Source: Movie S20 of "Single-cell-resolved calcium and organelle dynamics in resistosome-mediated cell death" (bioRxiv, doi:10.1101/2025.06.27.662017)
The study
The authors switch on a plant immune receptor pathway in Nicotiana benthamiana leaves and film living cells. Leaves transiently express the sensor Rpi-blb2, the helper NRC4 and a copper-inducible pathogen effector, AVRblb2, which Rpi-blb2 recognises. Copper is given two days after agroinfiltration, and leaf tissue is then imaged by confocal microscopy.

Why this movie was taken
It follows the nucleus alongside NRC4. Four panels: propidium iodide (magenta, top left), a dye the authors use to mark nuclei of dead cells; NRC4-GFP (yellow, top right); BFP-NLS (cyan, bottom left), a blue fluorescent protein targeted to the nucleus; and the merge (bottom right). The printed clock, read as h:min:s, runs from -00:46:31 to 01:00:39; its zero is a reference point chosen by the authors, not the time of copper addition. About 251 distinct frames, so roughly 26 s apart (calculated). Scale bar 20 µm. Movie S21 uses the same markers; this file is labelled S20. The plant background (wild type or nrc mutant) is not stated for this movie.

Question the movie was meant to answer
What happens to the nucleus, to each of the three signals and to the cell over time after the effector is induced?

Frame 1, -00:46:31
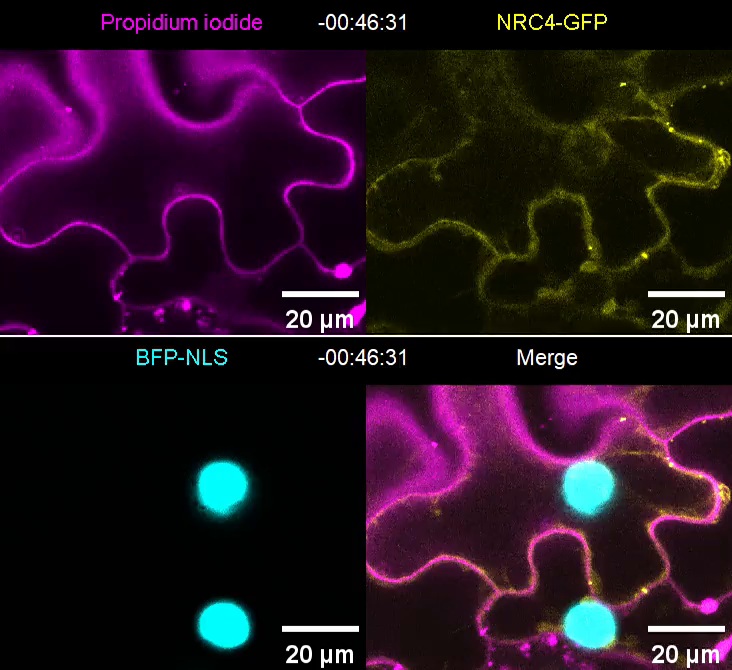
These are leaf epidermal pavement cells, interlocked by their lobed walls. Each is mostly vacuole, with the cytoplasm pressed into a thin layer against the wall and drawn around the nucleus. Rpi-blb2 senses AVRblb2 and activates the helper NRC4. In other work, activated NRC4 assembles into a resistosome at the plasma membrane, lets calcium in and leads to hypersensitive cell death. The experiment asks how the nucleus fares along that path and when the membrane barrier fails.

The two cells with labelled nuclei still look alive and compartmentalised. BFP-NLS is concentrated in two smooth, rounded nuclei about 13 µm across, one in the large central cell and one in its neighbour below, so nuclear import and the nuclear envelope are holding. Propidium iodide outlines the walls but is absent from both nuclei, which indicates intact plasma membranes. NRC4-GFP follows the cell periphery, thin cytoplasmic strands and a faint rim around the central nucleus, as expected of cytoplasm squeezed by a full vacuole.

A few bright NRC4 spots already sit along the periphery. They may be early activated assemblies, but one frame cannot separate these from other aggregates or bodies. Propidium iodide also stains compact bodies near the lower cells, possibly debris or already damaged neighbours.

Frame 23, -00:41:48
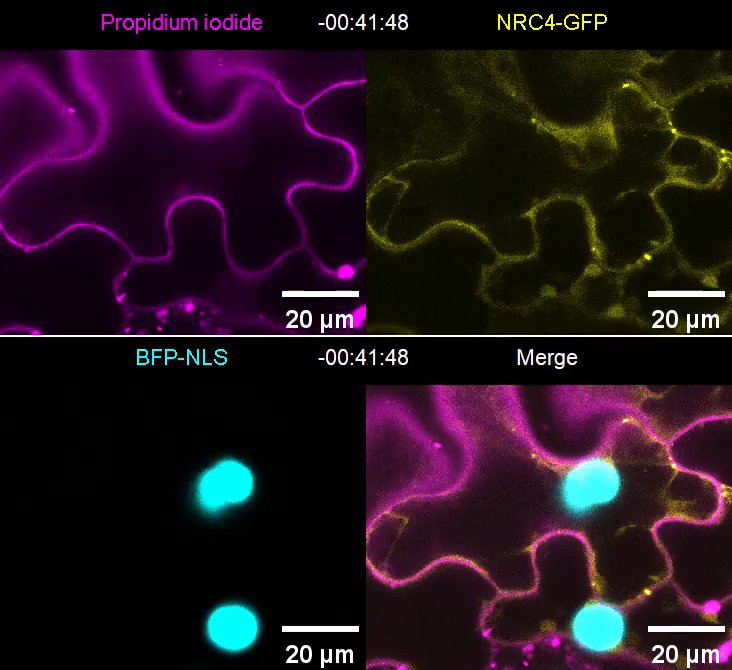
The central cell is still alive and rearranging its cytoplasm. NRC4-GFP shows strands crossing the vacuole that form, shift and vanish within about a minute. One links the cytoplasm beside the nucleus to the opposite wall lobe at -00:42:40 and has gone by -00:41:48. In plant cells, such remodelling is driven by actin and myosin and needs ATP and an intact vacuole membrane, so both are probably still working.

The central nucleus goes from round to elongated and two-lobed, while its neighbour stays round. Cytoplasm gathers between it and the upper wall, so cytoskeletal pulling or tilting is a likely cause. Its blurred lobe may simply lie out of focus. BFP-NLS remains nuclear and propidium iodide stays out, so this is not evidence of rupture.

Several NRC4 spots keep their places along the periphery while the strands move, which suggests they are anchored there. That fits membrane assemblies but does not prove them.

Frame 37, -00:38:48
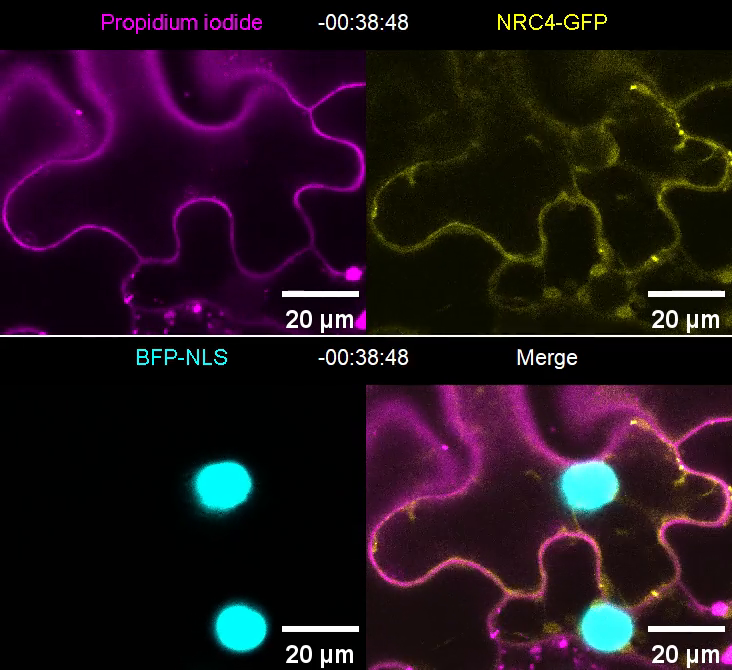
The central nucleus recovers a rounded outline. Its two-lobed shape resolves within about 90 seconds, with no loss of BFP-NLS and no propidium iodide entry. This reversibility strengthens the case for transient pulling, tilting or a change in focal plane rather than envelope damage.

The cytoplasm around it is also redistributed. The NRC4-GFP pool between nucleus and upper wall thins, leaving a clearer perinuclear rim, while strands rise from the opposite wall lobe. Two separate strands there give way to one bridge reaching the nucleus by the end. Such bridges are normally actin-supported tunnels through the vacuole, so the cell is probably still actively positioning its nucleus and has an intact tonoplast.

Most bright NRC4 spots hold their places along the wall, but one or two appear away from it, in the cell interior, at -00:41:22 and -00:40:44, then disappear. These are probably carried in a strand or by a moving organelle, so not every spot is a membrane-anchored assembly.

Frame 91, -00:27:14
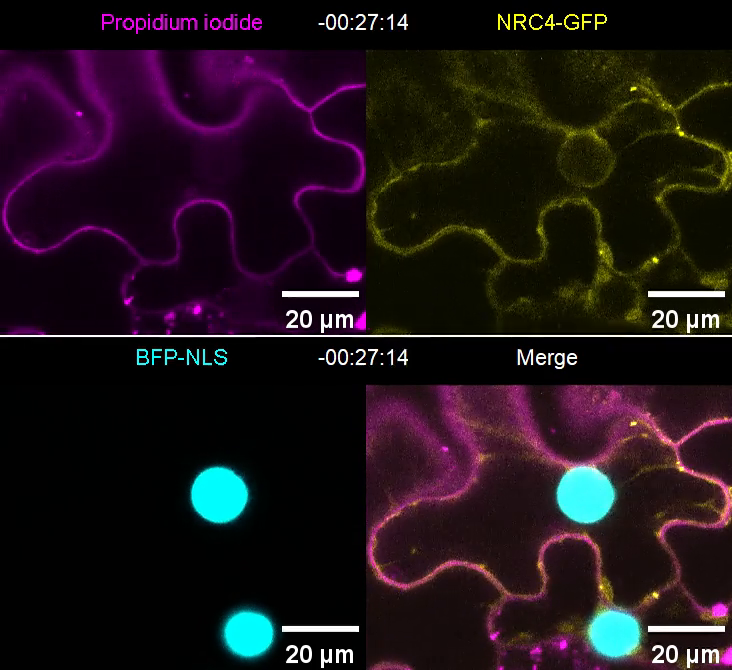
The central cell is still alive and keeps remodelling its cytoplasm, while its nucleus becomes rounder. The recovery noted earlier was incomplete: the lower nuclear edge is ragged again at -00:36:52, then smooths by about -00:33:01 and ends as a sharp disc about 15 µm across. The strand to the opposite wall lobe is gone by -00:34:57, so released cytoskeletal tension could explain the rounding. Slight swelling, or a focal plane nearer the nuclear middle, would look similar. BFP-NLS stays nuclear with no clear propidium iodide staining, so both barriers still hold.

NRC4-GFP marks a mesh of cytoplasm that fills the right-hand lobe at -00:36:52 and then breaks up into thinner, shifting strands. This continued traffic suggests that the tonoplast and actin system still work.

Some NRC4 spots persist at the same wall sites, but the cluster near the upper-right junction thins. NRC4 assemblies are therefore not visibly building up in this plane. The clearer NRC4 rim and faint haze over the nucleus may be perinuclear cytoplasm, not import.

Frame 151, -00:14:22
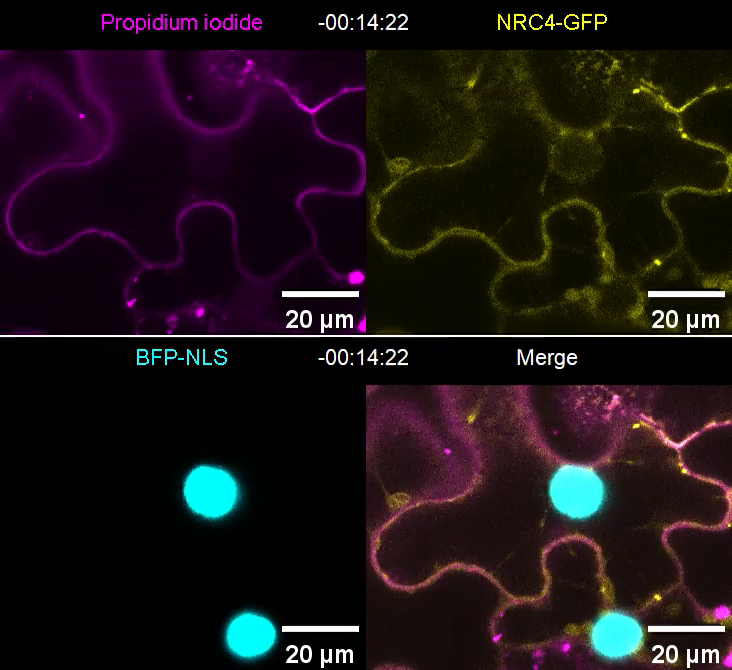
The central cell is still alive and pulling on its nucleus through its cytoplasm. The nucleus stays a round disc until about -00:18:39. By -00:16:31 NRC4-GFP marks a polygon of strands joining it to the wall, and by -00:14:22 most of that has gone, leaving the nucleus about 3.5 µm from where it was, relative to the walls, and slightly angular. The timing suggests actin strands are tugging it, and so quick a turnover needs energy and probably an intact tonoplast. The pause and slight narrowing argue against the progressive swelling I considered earlier.

The NRC4 rim blurs as the nucleus moves, probably from tilt or a change in depth. BFP-NLS remains confined and propidium iodide does not build up inside, so there is no sign of either barrier failing.

The upper-right neighbour changes more. From about -00:25 its interior gains a granular patch marked by both NRC4-GFP and propidium iodide, and the two patterns increasingly coincide. The patch lasts, and the central cell's edge does not sharpen with it, so a shift of the whole focal plane is unlikely. NRC4 clustering with dye-labelled damaged cytoplasm would fit early death there, but a local tilt of that cell or autofluorescent plastids remain possible. NRC4 spots persist at the upper-right junction, without sustained build-up. The NRC4 ring, about 6 µm across, in the left-hand neighbour may be cytoplasm around a plastid.

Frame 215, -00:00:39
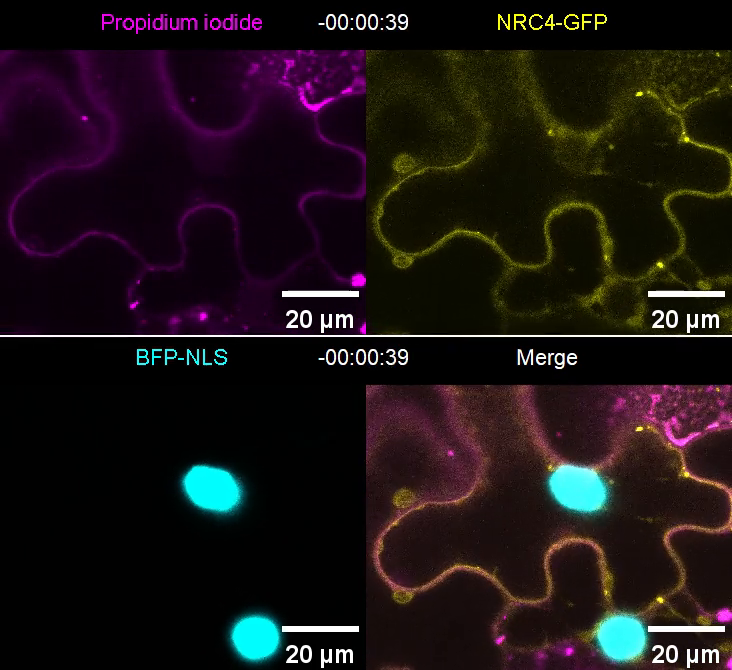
The clearest change is in the upper-right neighbour, which is probably collapsing as it dies. Propidium iodide builds up along its wall and in a granular, netlike interior, mostly between -00:12:01 and -00:07:31. NRC4-GFP rises in the same net while the earlier granular patch dims and the bright NRC4 line along the edge thins. Residual cytoplasm brought inward or into the focal plane as the cell loses turgor, together with dye uptake, would explain this. No labelled nucleus is visible there to confirm that the membrane barrier has failed.

The central cell still shows no sign of dye uptake and retains BFP-NLS, so neighbouring cells are not dying in step. A thick strand joins its nucleus to the lower wall at -00:12:01, thins by -00:09:52 and is gone by -00:07:31. The nucleus then flattens from a disc into a slanted oval about 16 by 12 µm. Lost cytoskeletal tension, tilting or early shrinkage could explain this; the lower nucleus stays round.

The central cell's cytoplasm slows but has not stopped. Thin strands and a few small NRC4-marked bodies still move across its right-hand arm until the end of the interval, though the thick bridges do not re-form. NRC4 spots persist at the wall without clear build-up.

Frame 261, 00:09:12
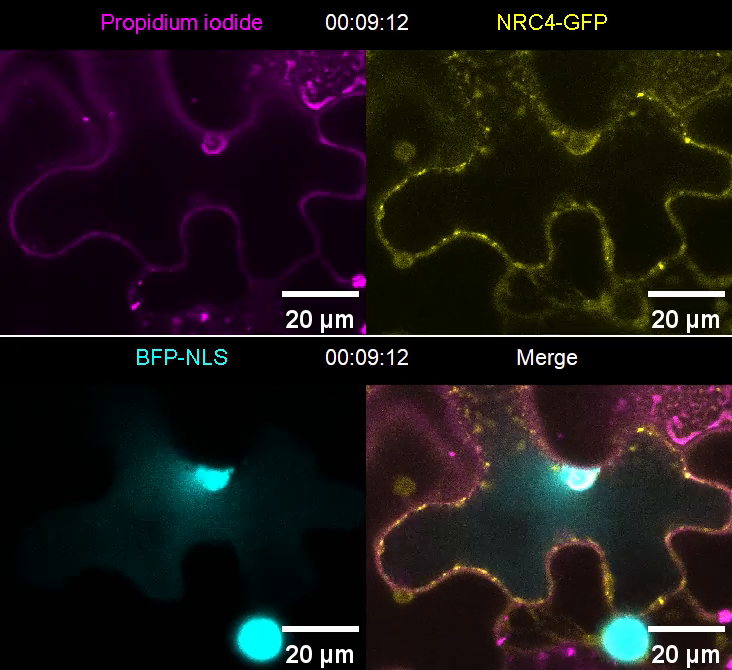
The central cell crosses into death in this interval, and its compartments fail in steps. At about 00:00:12, NRC4-GFP along its edge breaks from a smooth line into many puncta, the first clear build-up here, so the clock's zero seems to mark this event. It fits activated NRC4 clustering at the plasma membrane. Strand movement in this cell dies away at about the same time, so cytoskeletal transport has probably failed.

Its nucleus shrinks steadily from about -00:00:26, losing over a quarter of its cross-section by 00:03:12, so the earlier flattening was probably early shrinkage. BFP-NLS stays inside until then. At 00:03:25 it appears in cytoplasm beside the nucleus and at the opposite lobe, as the nucleus drops to a smaller cup against the wall: nuclear confinement fails within one frame, about 13 s. A weak propidium iodide ring in the nucleus brightens from the same moment. This may be early dye entry, though compaction of a faint signal already there could account for much of it. The vacuole remains dark, so the tonoplast still holds.

From 00:08:46 BFP-NLS enters the lumen, first faintly in the right-hand arm, and by 00:09:12 it floods out from the nucleus: the tonoplast has probably ruptured, over five minutes after the nuclear leak. The spread stops at the cell border, so protein is still largely retained. The lower nucleus stays round and dye-free, so death remains cell by cell.

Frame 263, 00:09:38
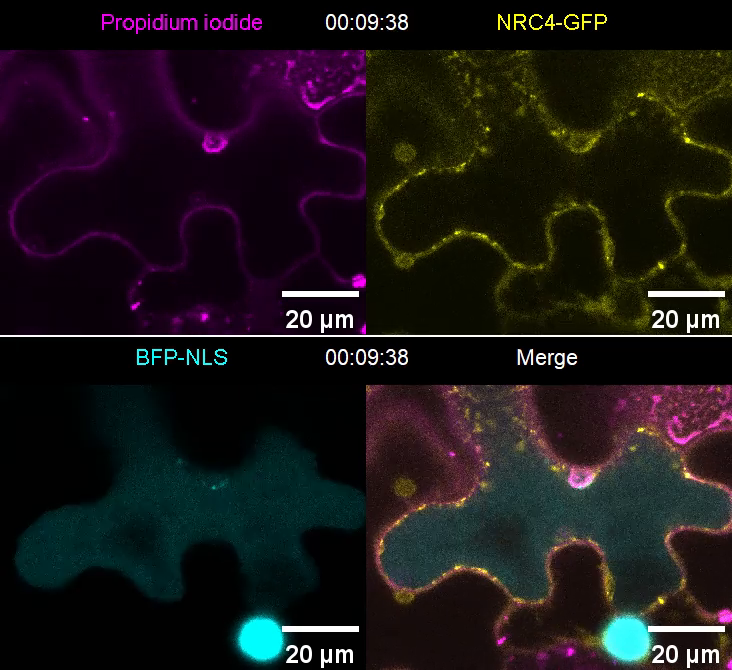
The central cell's nucleus empties its soluble BFP-NLS into the former vacuole within about 26 seconds. The bright cup at 00:09:12 is a small remnant by 00:09:25 and a few specks by 00:09:38, while the gradient around it flattens into an almost even fill reaching the far lobes. Spreading tens of micrometres this fast fits free diffusion in a watery lumen, which strengthens the case for tonoplast rupture. A soft-edged dark patch in the left lobe excludes BFP and may be a surviving vacuolar pocket or another body.

Propidium iodide still marks the nuclear remnant as a ring, so dye-binding material, probably chromatin, stays while mobile protein leaves. NRC4-GFP also stays in peripheral puncta and around the nucleus without visibly flooding the lumen, as expected if much of it is held on membranes. BFP still stops sharply at the cell border, so large-scale protein loss through the plasma membrane is not evident.

The lower neighbour keeps its round BFP nucleus and shifts its NRC4-marked strands, so it is probably still alive.

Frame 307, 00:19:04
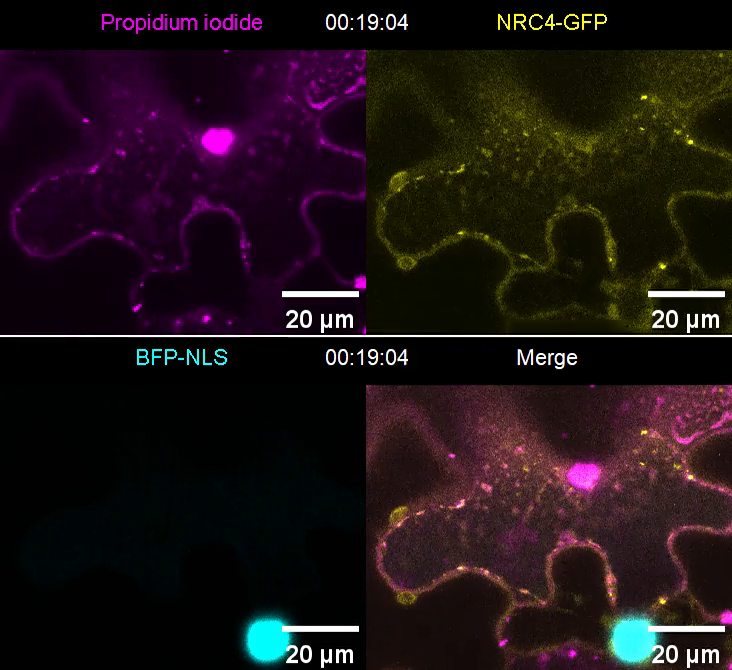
The dead central cell now loses its remaining soluble protein and collapses. BFP-NLS in its lumen falls by over a third in the first minute or so, then holds nearly level until about 00:15:30, and drops to near background by 00:17:30. The lower nucleus stays bright, so bleaching is an unlikely sole cause. Leakage through a failing plasma membrane fits best, because a haze in the propidium iodide channel rises across the cell as BFP falls; degradation or quenching in mixed vacuolar sap could add to it.

In that same step, the crisp upper border blurs and propidium iodide- and NRC4-positive specks appear across the cell. Turgor loss probably lets the outer wall sag, bringing the cell's surface and residual cytoplasm into the focal plane. From about 00:17:46 the NRC4-marked cell edge also lifts off the wall beside the lower cell's lobe, leaving a gap of 2–3 µm: the dead protoplast is shrinking away from its wall. The fading of NRC4 puncta along the upper border is therefore not clear disassembly.

Propidium iodide now fills the nuclear ring to a bright, solid mass about 8 µm across, as expected of dye binding retained chromatin; this is the first unmistakable dye staining of this nucleus. The patch that excluded BFP later stains faintly near the same place, making a surviving vacuolar pocket less likely. The lower neighbour still shifts NRC4-marked strands and excludes dye from its nucleus, so it is probably alive.

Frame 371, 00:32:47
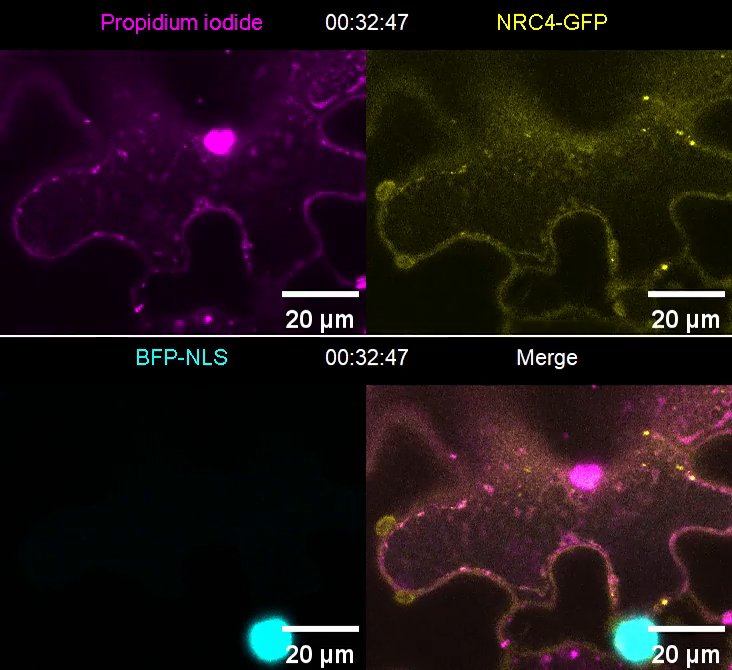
The dead central cell has reached a slow, passive phase, losing residual protein with only slight further shrinkage. Its propidium iodide-stained nucleus keeps its size, about 8 µm, without fragmenting. Chromatin therefore seems to persist as a compact mass after the soluble nuclear contents have gone. The faint BFP-NLS left in the lumen sinks to background. The NRC4-marked edge stays lifted off the wall beside the lower lobe, by about 3 µm, so the protoplast remains locally detached.

NRC4-GFP specks over the cell and along its border dim gradually, while many propidium iodide specks remain. Because the focal plane now looks fairly stable, loss of NRC4-GFP is likelier than drift here. Proteolysis or GFP quenching in acidic sap could cause it; bleaching may contribute, though spots near the upper-right junction and the lower nucleus stay bright.

The lower neighbour is changing state. Its NRC4-marked strands shift actively at first, slow after about 00:23 and stop by about 00:29, when movement there is no greater than in the dead cell. Its nucleus is still round and dye-free and holds BFP-NLS, so transport has probably failed while both barriers hold; strands leaving the focal plane are a weaker explanation. In the left-hand cell the upper NRC4-ringed body slides about 4 µm along the wall, mostly late, which fits a plastid or other organelle carried in active cytoplasm.

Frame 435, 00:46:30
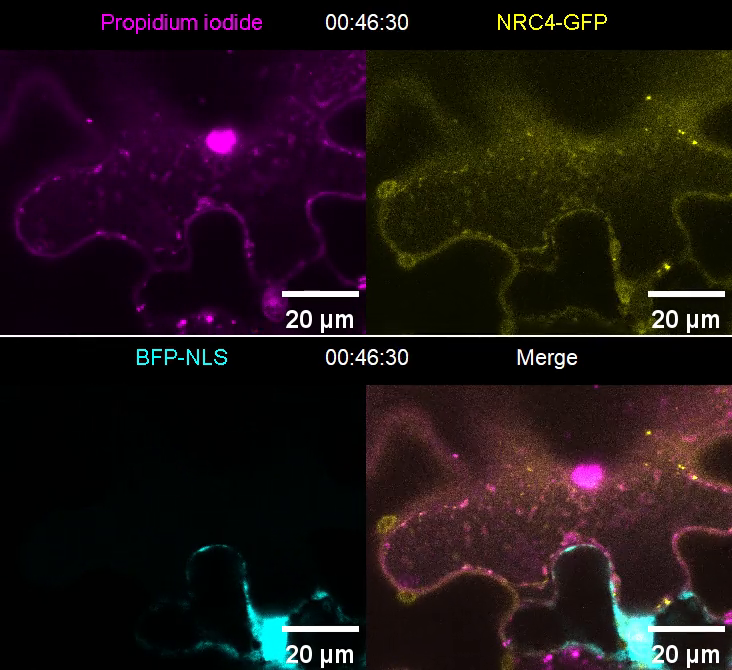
The lower neighbour now enters death, and its nucleus leaks before its vacuole fails, as in the central cell. Its cytoplasm is already still. The nucleus shrinks slightly from about 00:34 but holds BFP-NLS until 00:40:03. From about 00:40:29 BFP escapes into cytoplasm pooled beside the nucleus, and over the next two minutes it spreads in a thin layer lining the cell's lobes. The vacuole stays dark through 00:46:30, so nuclear confinement has failed while the tonoplast probably still holds.

A faint propidium iodide signal in this nucleus creeps up from about 00:37, before the leak, and keeps rising smoothly through it, marking a mottled body about 8 µm across by 00:46:30. Nuclear compaction can explain part of the early rise, but the later increase is large enough that some dye entry is probable. No sharp step separates the two, so their order is not resolved. NRC4-GFP thickens in the cytoplasm beside the nucleus, without the clear puncta build-up along the edge seen in the central cell.

This leak comes about 37 minutes after the central cell's. That could reflect later effector or receptor activation in this cell, or a signal from its dying neighbour. The central cell's stained nuclear remnant is essentially unchanged.

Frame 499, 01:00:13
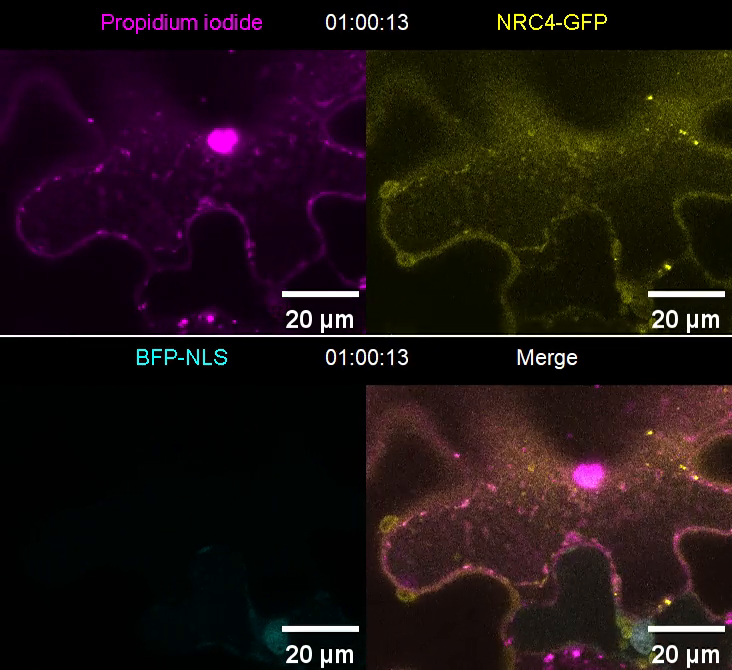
The lower neighbour now loses internal compartmentation and most of its soluble protein. Its BFP-lined vacuole stays dark until about 00:50:00. Then, between 00:50:07 and 00:51:00, a weak BFP haze fills the lobes while the thin layer lining them fades, so the tonoplast has probably ruptured about ten minutes after the nuclear leak. The haze dims at once, and from 00:51:37 the BFP in and beside the nucleus falls away within about a minute. Unlike in the central cell, the lumenal flood is faint and brief. Escape through the plasma membrane, degradation or quenching probably removes the protein about as fast as it is released. A faint, even haze returns from about 00:54 and persists.

Propidium iodide in this cell's nuclear region also fades from 00:51:37, by about half within three to four minutes, leaving a faint BFP-marked body about 6 µm across. Its fall alongside BFP suggests that nuclear contents disperse or move out of focus; lasting dye-stained chromatin, as in the central cell, is not shown here. NRC4-GFP thins along the lobe without clear puncta build-up.

The central cell's stained remnant persists, and the left-hand cell keeps its NRC4-ringed bodies with no visible sign of death.

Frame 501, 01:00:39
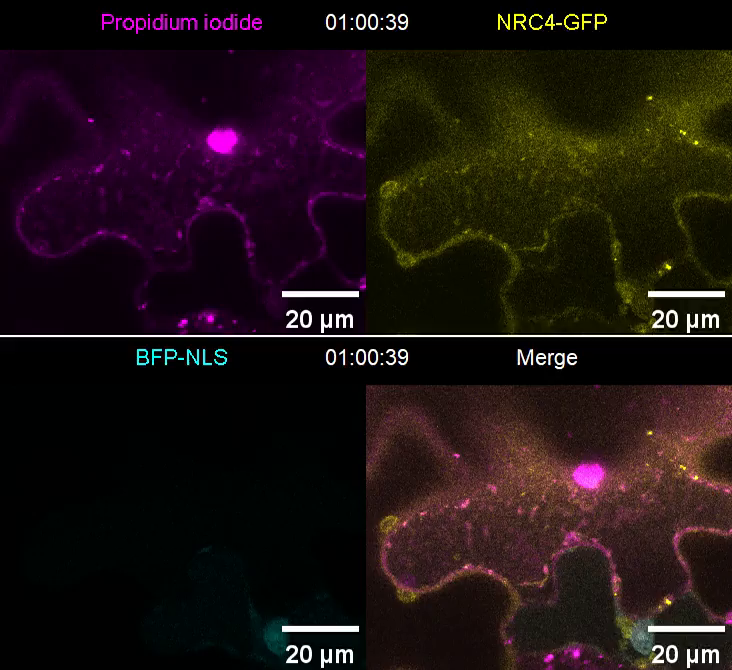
Neither dead cell changes visibly in these last 26 seconds. In the central cell, the same length of time was enough for BFP-NLS to flood and even out across the lumen, so the lower cell's fast mixing is probably over. Its weak BFP haze stays nearly even and still stops at the cell border, with a brighter nuclear remnant and a trace lining the lobe tip. Some protein is therefore still held inside, probably by residual membrane or by slow passage through the wall.

The central cell's propidium iodide-stained nucleus keeps its place and compact form about 51 minutes after BFP flooded the lumen, which fits durable, immobile chromatin. The NRC4-GFP spots near the upper-right junction also persist, suggesting stable structures, though they were there before death and so cannot by themselves be read as its trigger. The left-hand cell keeps its NRC4-ringed bodies in place with no sign of dying, but so short an interval cannot show whether its cytoplasm is still active.

